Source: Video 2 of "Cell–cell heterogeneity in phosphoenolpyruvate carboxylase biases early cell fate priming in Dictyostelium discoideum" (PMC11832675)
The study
The authors knock out the gene for PEPC, a metabolic enzyme that makes oxaloacetate from phosphoenolpyruvate, and examine growth, metabolism and cell-type differentiation during starvation-induced multicellular development.

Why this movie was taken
It follows the knockout (pepc-) carrying two cell-type reporters; a companion movie shows the parental strain Ax2. Green is ecmAO:Achilles (prestalk promoter activity); magenta is pspA:mCherry (prespore promoter activity). There are four panels: green top left, magenta top right, transmitted light bottom left, merge bottom right. The printed clock runs from 10:00 to 27:00, taken as hours:minutes after nutrient removal, as in the matching figure. There are about 341 distinct images, so roughly one every 3 min (inferred). Scale bar 100 µm.

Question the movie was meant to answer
In cells lacking PEPC, when and where do the prestalk and prespore reporters appear, and how are the labelled cells arranged as the multicellular structures develop?

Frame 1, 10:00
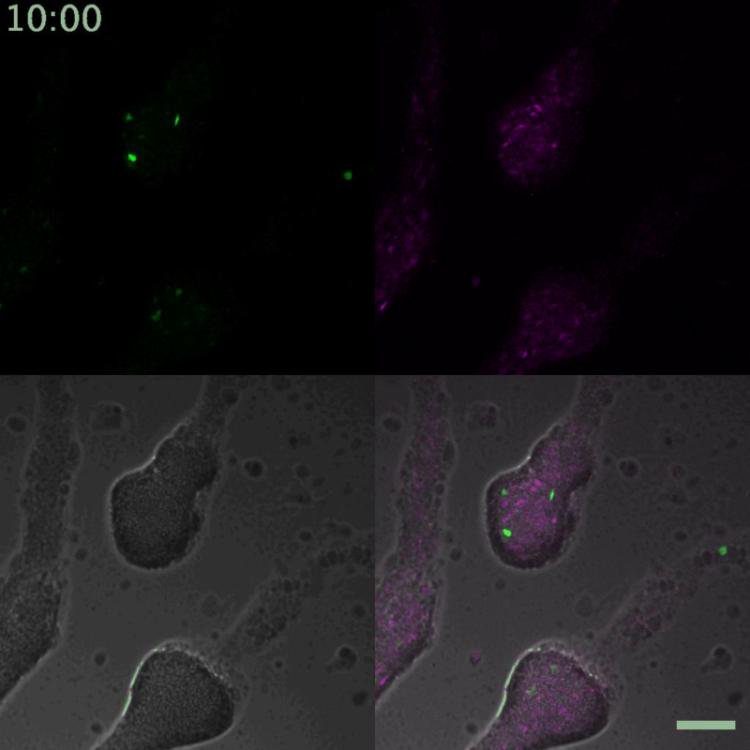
Starved Dictyostelium amoebae stop growing, relay pulses of cAMP and crawl toward the source, joining head to tail into streams that collect as mounds. In wild-type development, mound cells then diverge: prestalk cells, which mostly build the stalk, sort to the tip, while prespore cells fill the rest, guided by cAMP, DIF-1 and differential movement and adhesion. Here the cells lack PEPC, which makes oxaloacetate and so can refill the TCA cycle, perhaps mattering as starving cells live off their own protein. The ecmAO:Achilles and pspA:mCherry reporters ask whether that loss alters the timing, number or placement of the two fates.

At 10 h the knockout is in late aggregation. Streams still run into dense, optically dark mounds 150–200 µm across with no tip yet, so chemotaxis and cell–cell cohesion work without PEPC. The pspA reporter is weak and speckled through mounds and streams alike, which could be early, unpatterned promoter activity or partly background. Strong ecmAO signal is confined to a few scattered cells, including one in a thin stream outside the mounds. These are probably precocious expressers; they mark no prestalk region, so neither cell type is yet spatially organised.

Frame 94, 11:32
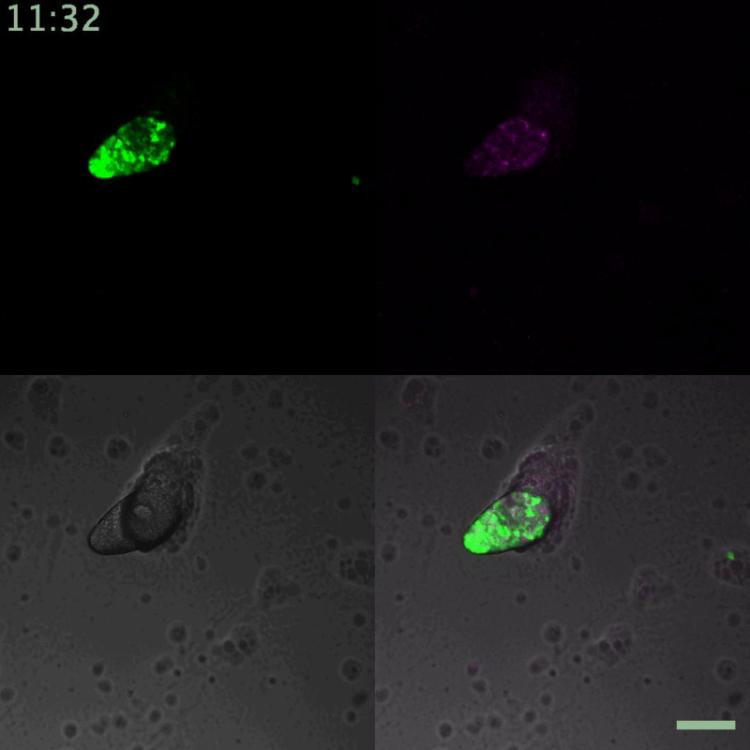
The remaining mound has broken symmetry and is forming a tip as its cells switch on the prestalk programme. ecmAO:Achilles spreads from a few cells to many by about 10:46. Its brightest cells already gather at one end by 10:32, before a tip clearly projects there around 11:02. By 11:32 that tip is almost solidly labelled, while bright cells remain scattered through the body. Prestalk cells therefore seem to arise dispersed and sort toward a cAMP-emitting tip, as known in wild type, although local induction could contribute. The scattered cells may still be sorting or be anterior-like cells.

pspA:mCherry stays weak and speckled, mainly in the body and fainter at the tip. Its body signal has barely risen since 10:00, so strong prespore induction has not begun. In the companion Ax2 movie, aggregates start at a similar level but are nearly four times brighter by the time they show tips. If display settings match, slow mCherry maturation cannot explain the weakness: these cells form a tip without the prespore rise that normally accompanies it. The mound is also compacting, leaving some stream cells behind, while neighbouring aggregates have moved out of view.

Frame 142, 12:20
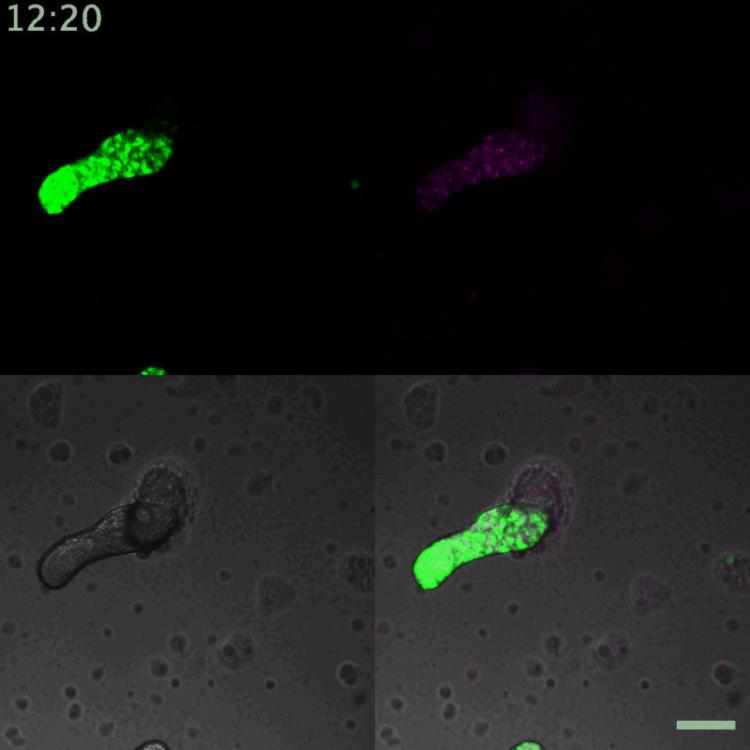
The aggregate is now extending into a finger, the stage before it either migrates as a slug or culminates. Its rear stays in place while the tip advances roughly 90–100 µm in 48 min, about 2 µm/min, and a narrow neck forms behind it. The structure is therefore stretching by coordinated forward cell movement, probably guided by cAMP from the tip, and is not yet migrating as a whole.

Prestalk organisation strengthens: ecmAO:Achilles cells form a larger, nearly solid anterior zone, dense labelling continues through the neck, and the body becomes more evenly peppered with positive cells. Sorting and new promoter activity could both contribute; near-saturated signal at the tip hides individual cells. pspA:mCherry remains weak, strongest in the body but extending faintly forward, so no sharp prespore boundary exists yet.

The cells behind have gathered into a rounded clump with weak pspA and almost no ecmAO signal, so they seem outside this prestalk programme.

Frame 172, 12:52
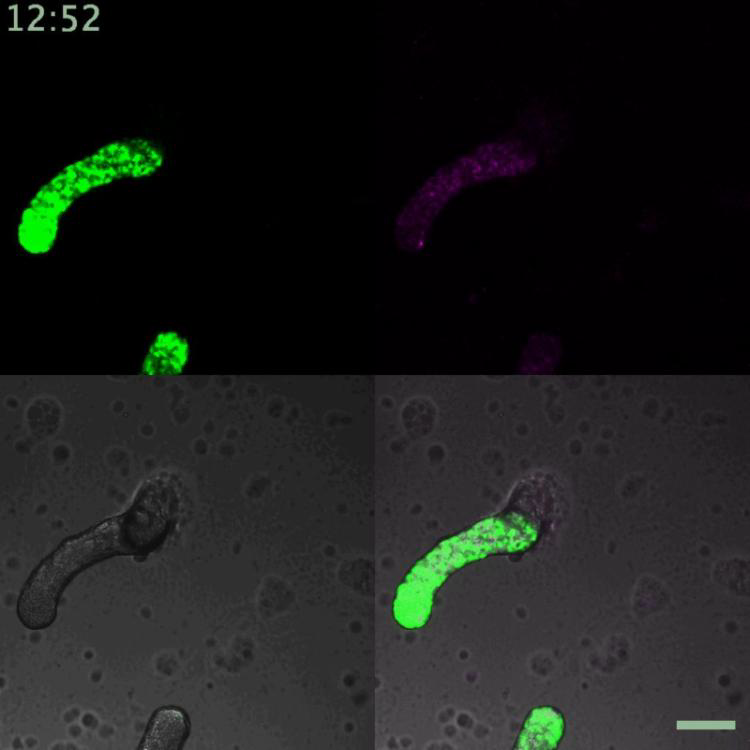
The aggregate is becoming a slug-like cylinder as rear cells feed forward into the finger. Its tip advances about 75 µm in 32 min, slightly over 2 µm/min, while its rear thins and shifts only about 20 µm, so extension still outpaces whole-body migration. The bulge behind the neck is drawn out into an evenly wide, curving body, as expected if cells are intercalating and moving toward the tip.

The prestalk pattern sharpens but is unusually extensive. ecmAO:Achilles cells fill a compact anterior cap, and the densely labelled neck behind it resolves into a mosaic with unlabelled gaps, wider toward the rear. Continued sorting would explain this, although stretching could also spread cells apart. Nearly nine-tenths of the imaged slug area is now above a cutoff that only about 40% exceeds in slugs of the companion Ax2 movie. Unless display scaling differs, far more of this tissue has switched on the prestalk promoter. pspA:mCherry remains weak and mostly in the body; one bright spot near the tip is too isolated to signify prespore induction.

A second structure advances into view at roughly 2 µm/min. Its leading end is patchily ecmAO-positive without a solid cap, so prestalk organisation differs between neighbouring knockout structures.

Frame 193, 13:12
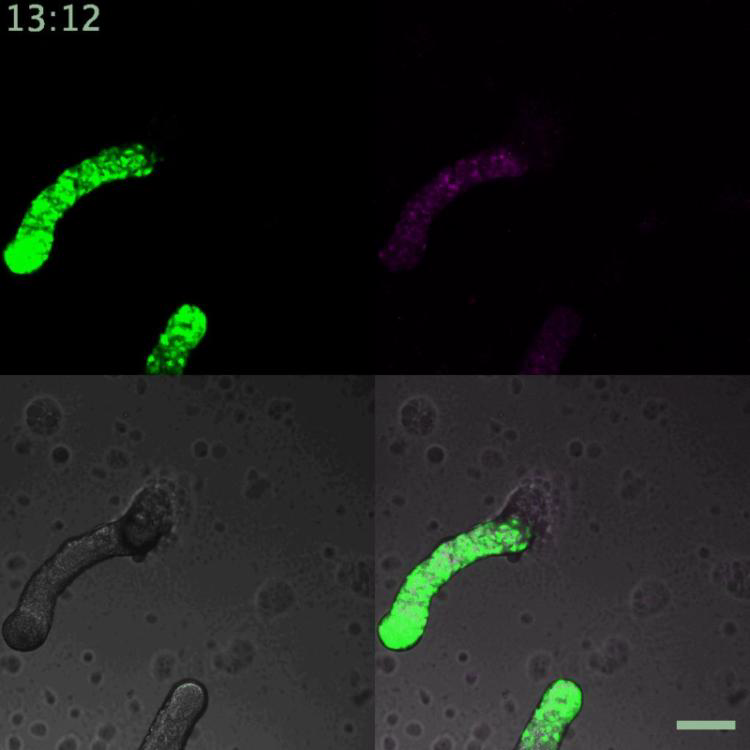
The slug keeps extending while its prestalk tip changes heading. The tip advances roughly 40–45 µm in 20 min, again about 2 µm/min, against about 15 µm at the rear of the labelled column, so forward movement still exceeds whole-body migration. Most of the tip's advance comes in the first 10 min; it then slows and bends sideways. By 13:12 the ecmAO:Achilles cap is a rounded head with a slight waist behind it. Slower tip cells with followers still pushing forward could produce this, as could a changed cAMP source within the tip.

The second slug advances faster, nearly 3 µm/min, and its patchy front consolidates into a mostly ecmAO-positive cap with bright cells scattered behind. The difference between neighbours noted earlier therefore looks largely like timing: prestalk cells are probably still sorting forward there, although new expression could contribute.

pspA:mCherry remains weak and speckled, mainly in the bodies, with no clear prespore induction.

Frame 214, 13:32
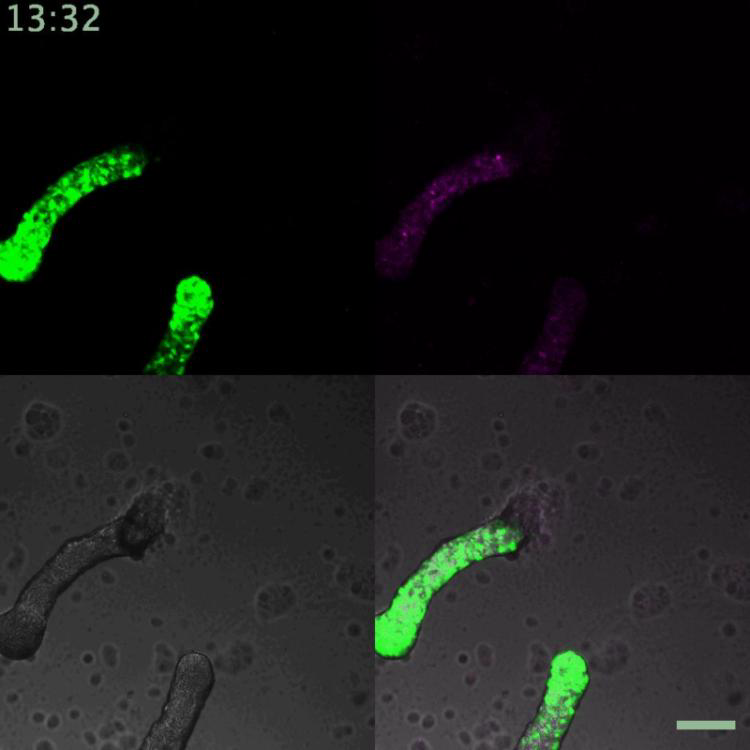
The two slugs now differ mainly in how fast they advance. The second moves steadily, its tip covering about 50 µm in 20 min (roughly 2.4 µm/min), which suggests sustained collective movement. In the first, the rear of the labelled column creeps forward only about 15 µm and the head shows similarly slow displacement. Its front leaves view, so tip speed can no longer be measured. Earlier extension outpaced rear movement; that difference may now be shrinking.

Prestalk zoning sharpens in the second slug: ecmAO:Achilles cells fill a compact cap, with a graded transition to a sparser mosaic behind. The first slug keeps a dense front, but unlabelled gaps become clearer in its body. Continued forward sorting fits both, though stretching or changing focal depth could also expose gaps. Scattered positive cells persist to the rear and may be anterior-like cells.

pspA:mCherry remains weak and body-biased, without a clear prespore rise. The clump behind stays nearly ecmAO-negative and in place.

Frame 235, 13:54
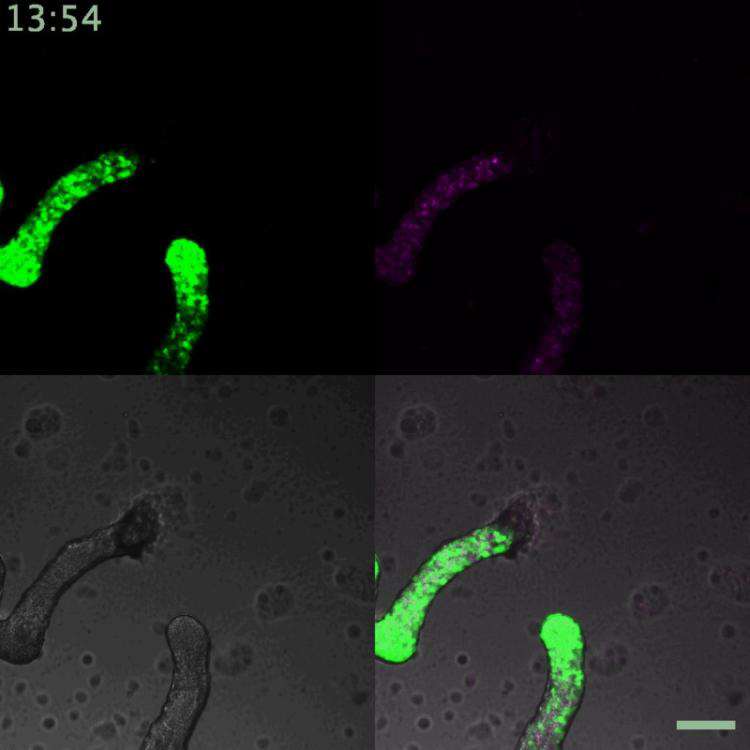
The second slug is now moving as a coherent, polarised unit and its tip is steering. The tip advances about 65 µm in 22 min, near 3 µm/min and without a marked pause, so it has sped up slightly. It also turns, leaving the body in a gentle curve as following cells take the path set by the tip.

Its ecmAO:Achilles cap loses its remaining gaps and becomes nearly solid, while positive cells behind grow sparser toward the rear. Continued forward sorting is the simplest reading. Faint pspA:mCherry is most visible behind the cap, but it has not clearly risen.

The first slug barely advances: its labelled rear creeps forward about 15–20 µm, and its visible head moves roughly 10 µm. Cells are thus still leaving the stationary clump end only slowly. An ecmAO-positive structure enters beside that head from about 13:48. It could be a third slug, or this slug's own front curling back, in which case the "head" is really a bend.

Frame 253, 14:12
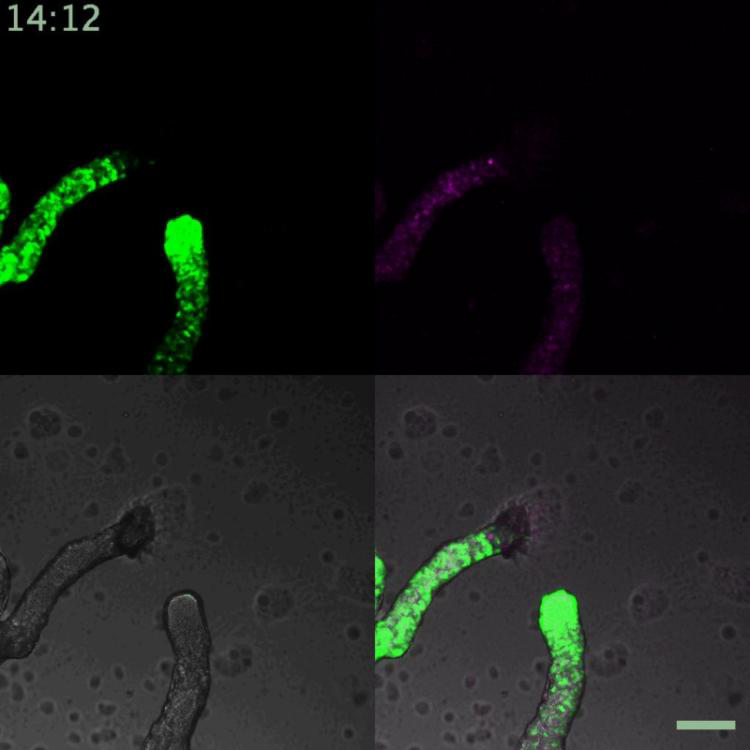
The second slug now has a more sharply defined prestalk zone while it advances. Its ecmAO:Achilles-positive cells form a solid cap about 70–75 µm long, and the dense transitional band behind it has thinned into a mosaic, leaving an abrupt boundary. Positive cells may be joining the cap as negative cells fall behind, though single-cell paths are not resolved. The tip moves steadily, about 40 µm in 18 min (just over 2 µm/min), slower than before.

In the first slug, the once nearly solid "head" becomes patchy, while the ecmAO-positive structure beside it enlarges. Because the other cap stays bright, general bleaching is unlikely. I now favour a bend through which prestalk-rich cells have passed, so the slow "head" movement noted earlier probably did not measure tip speed. A separate neighbour remains possible. Its labelled rear recedes about 20 µm from the clump, leaving an ecmAO-poor connection.

pspA:mCherry stays weak and body-biased, so prespore induction is still not evident.

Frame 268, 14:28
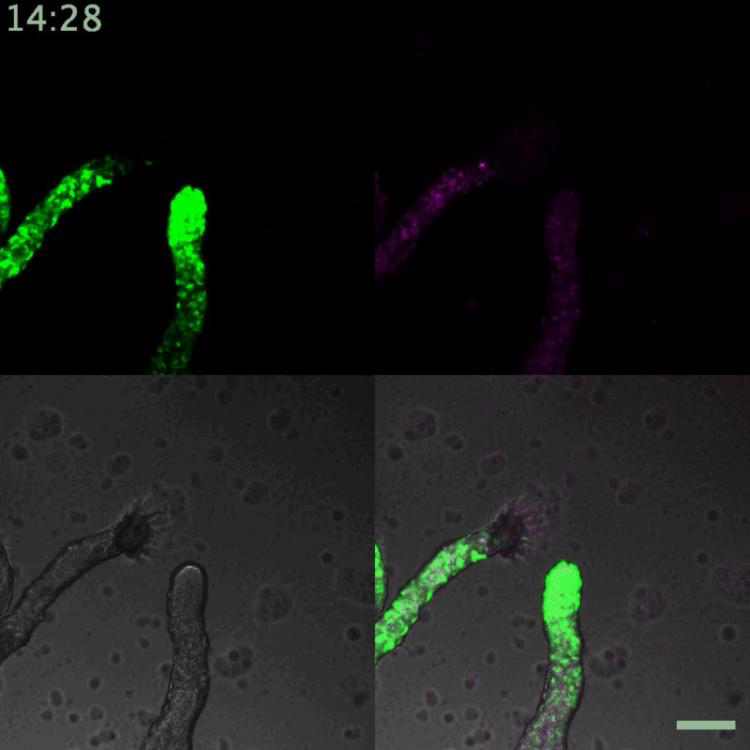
The second slug's prestalk zone is lengthening as its tip advances. The tip travels about 50 µm in 16 min, steadily near 3 µm/min, while the rear boundary of the ecmAO:Achilles cap follows by only about 20 µm, so the cap grows from roughly 75 to 105 µm. It also tapers slightly, so some of this is cells rearranging into a longer, narrower front. Positive cells from the mosaic behind probably join too, through sorting or rising promoter activity, but individual paths remain unresolved.

The first slug's bulging bend straightens and leaves view. Its body thins, and its ecmAO label becomes patchier. This fits a bend pulled taut by cells moving on, although a focal shift could widen the gaps. Its labelled rear withdraws another 15–20 µm from the stationary clump.

Near that rear, pspA:mCherry speckles look slightly more distinct. This may hint at prespore activation in scattered cells, but remains too weak and local to call induction.

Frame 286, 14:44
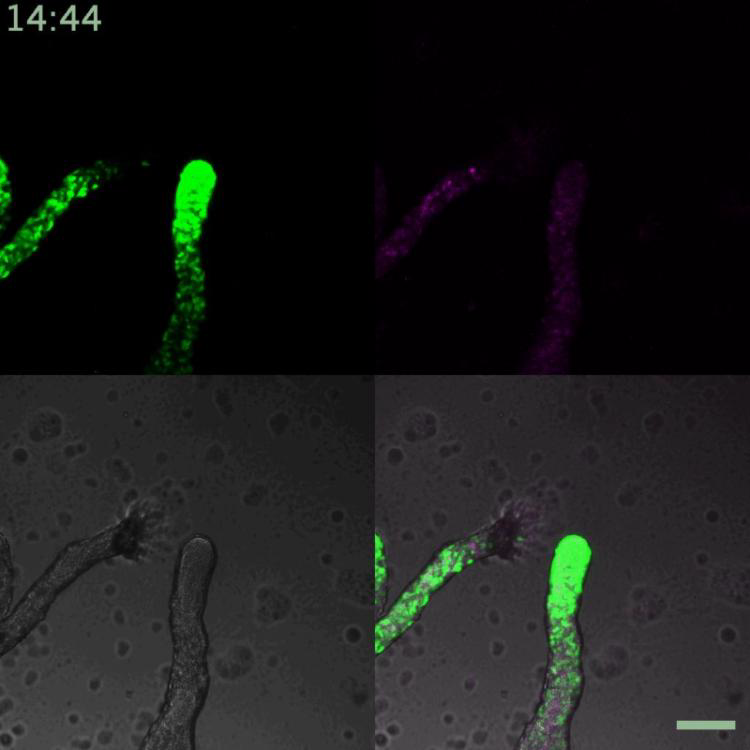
The second slug's prestalk region is lengthening while becoming less tightly packed at its rear. Its tip advances about 45–50 µm in 16 min, still near 3 µm/min, and leans slightly sideways as it steers. The rear edge of the dense ecmAO:Achilles zone barely moves, so the zone grows from about 105 to 140 µm. Its front stays solid, but its rear third opens into a gappy band, softening the abrupt boundary seen at 14:12. Stretching of the front, lagging cap cells or recruitment from the mosaic could each contribute. In wild type, ecmAO marks both an anterior pstA zone and a looser pstO zone behind; the gappy band may be an early equivalent, but this reporter cannot separate them.

The first slug's labelled rear withdraws another 20–30 µm as its body thins, while the clump stays put. Its few brighter pspA:mCherry speckles persist and move along with the tissue, so they are probably real expressing cells, but they have not spread. Broad prespore induction is still not evident.

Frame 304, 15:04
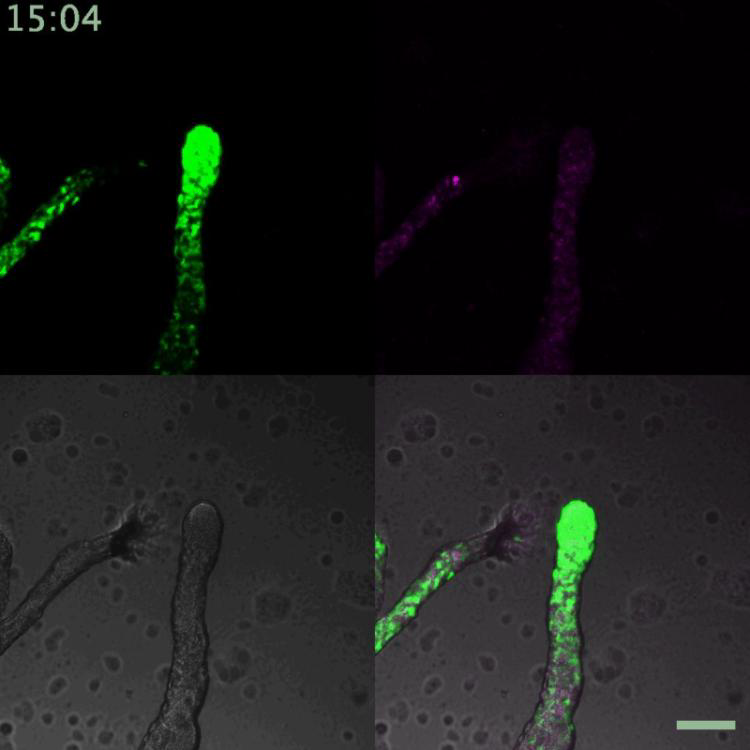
The second slug is forming a club-shaped prestalk head while its body draws out behind. The tip advances about 60 µm in 20 min, steadily near 3 µm/min, but the rear limit of dense ecmAO:Achilles cells moves much less. The band behind the head therefore stretches into a narrow neck with widening gaps, and its rear edge, abrupt around 14:54–15:00, has blurred by 15:04. The fully packed part now occupies the wider rounded head. Strongly cohesive tip cells could hold together while cells behind intercalate and fall back; some band cells may also still be joining the tip. Farther back, positive cells are sparser, which leaves mostly unlabelled tissue where prespore cells would be expected.

In the first slug, labelled tissue withdraws another 20–30 µm from the stationary clump and thins, leaving one positive cell or small group behind. A bright pspA:mCherry spot travels about 35 µm with the departing rear, so it is probably a cell or small cluster expressing strongly. Elsewhere pspA stays weak, without general prespore induction.

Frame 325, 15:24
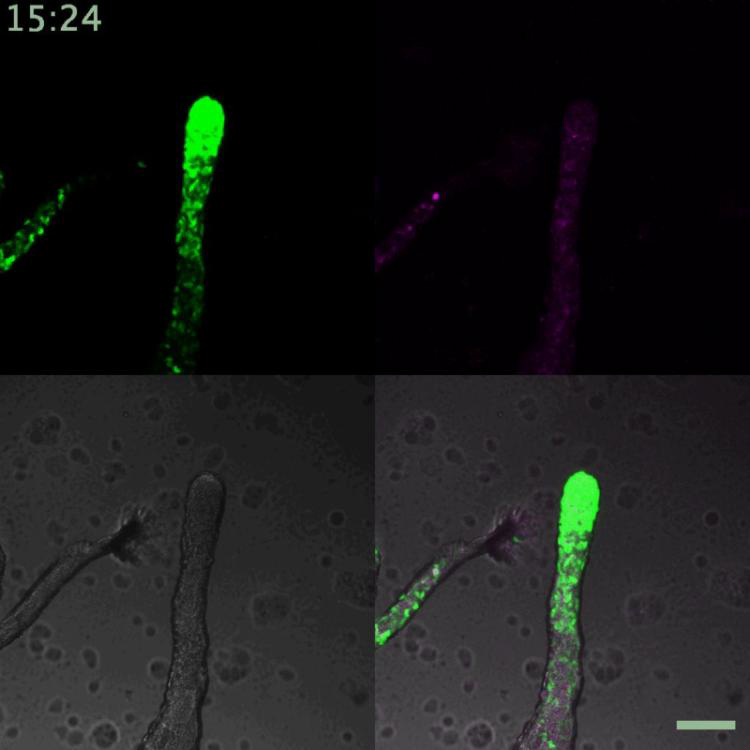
The second slug is resolving into three prestalk densities along its axis as it advances. Its tip covers about 50 µm in 20 min, a steady 2.5 µm/min. The fully packed ecmAO:Achilles cap stays about 105–110 µm long and moves with it, regaining a clearer rear edge, so the blurring at 15:04 was transient. Behind the cap, the mosaic grows from about 115 to 165 µm because its rear limit hardly moves; by 15:20 it gives way abruptly to sparsely positive tissue. This strengthens the resemblance to wild-type pstA, pstO and prespore order, though this reporter cannot prove those identities. Tissue stretching or slower mosaic cells could lengthen the band.

In the first slug, labelled tissue leaves the stationary clump faster: its bright pspA:mCherry spot travels about 45–50 µm. The body narrows, and the drawn-out connection may be largely collapsed slime sheath. pspA stays weak elsewhere, even where prespore cells would be expected, so their induction still lags prestalk patterning.

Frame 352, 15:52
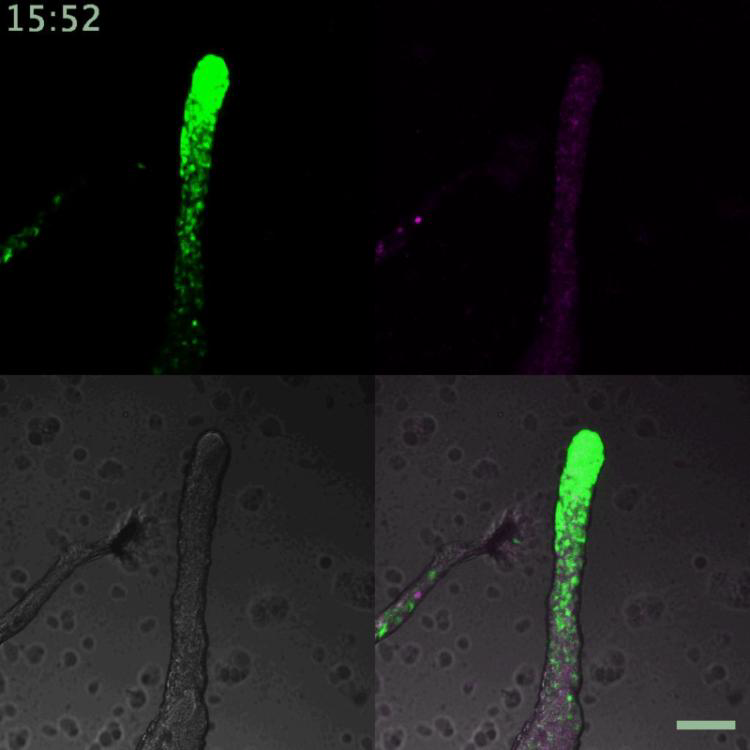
The second slug is stretching: its front outruns much of the tissue behind, while at least one strongly prestalk cell runs forward through slower neighbours. The tip keeps its 2.5 µm/min (about 70 µm in 28 min). A bright ecmAO:Achilles cell, or small group, far behind the cap travels about 75 µm, but pspA-speckled cells around it move mostly 0.5–1 µm/min and dimmer ecmAO cells about 1.5–2 µm/min. Faint sheath signal could lower the first estimate a little. Faster or better-directed movement of prestalk cells through the body is what forward sorting requires, though one bright cell is a small sample.

The prestalk pattern softens into a gradient. Only the front stays fully packed; gaps open behind it, with dense ecmAO cells running farther back along one flank. The mosaic's abrupt rear edge moves forward at first, then blurs after about 15:38 as positive cells spread more evenly rearward. The three clear zones were thus transient. Unequal cell speeds and stretching could explain this, as could body rotation or new expression.

The first slug's bright pspA:mCherry spot moves about 50 µm, slightly slower than before, followed by ever fewer ecmAO cells. The tube outline persists as they leave, supporting a vacated slime sheath. In the second slug pspA remains weak, even along the whole axis, with no prespore zone.

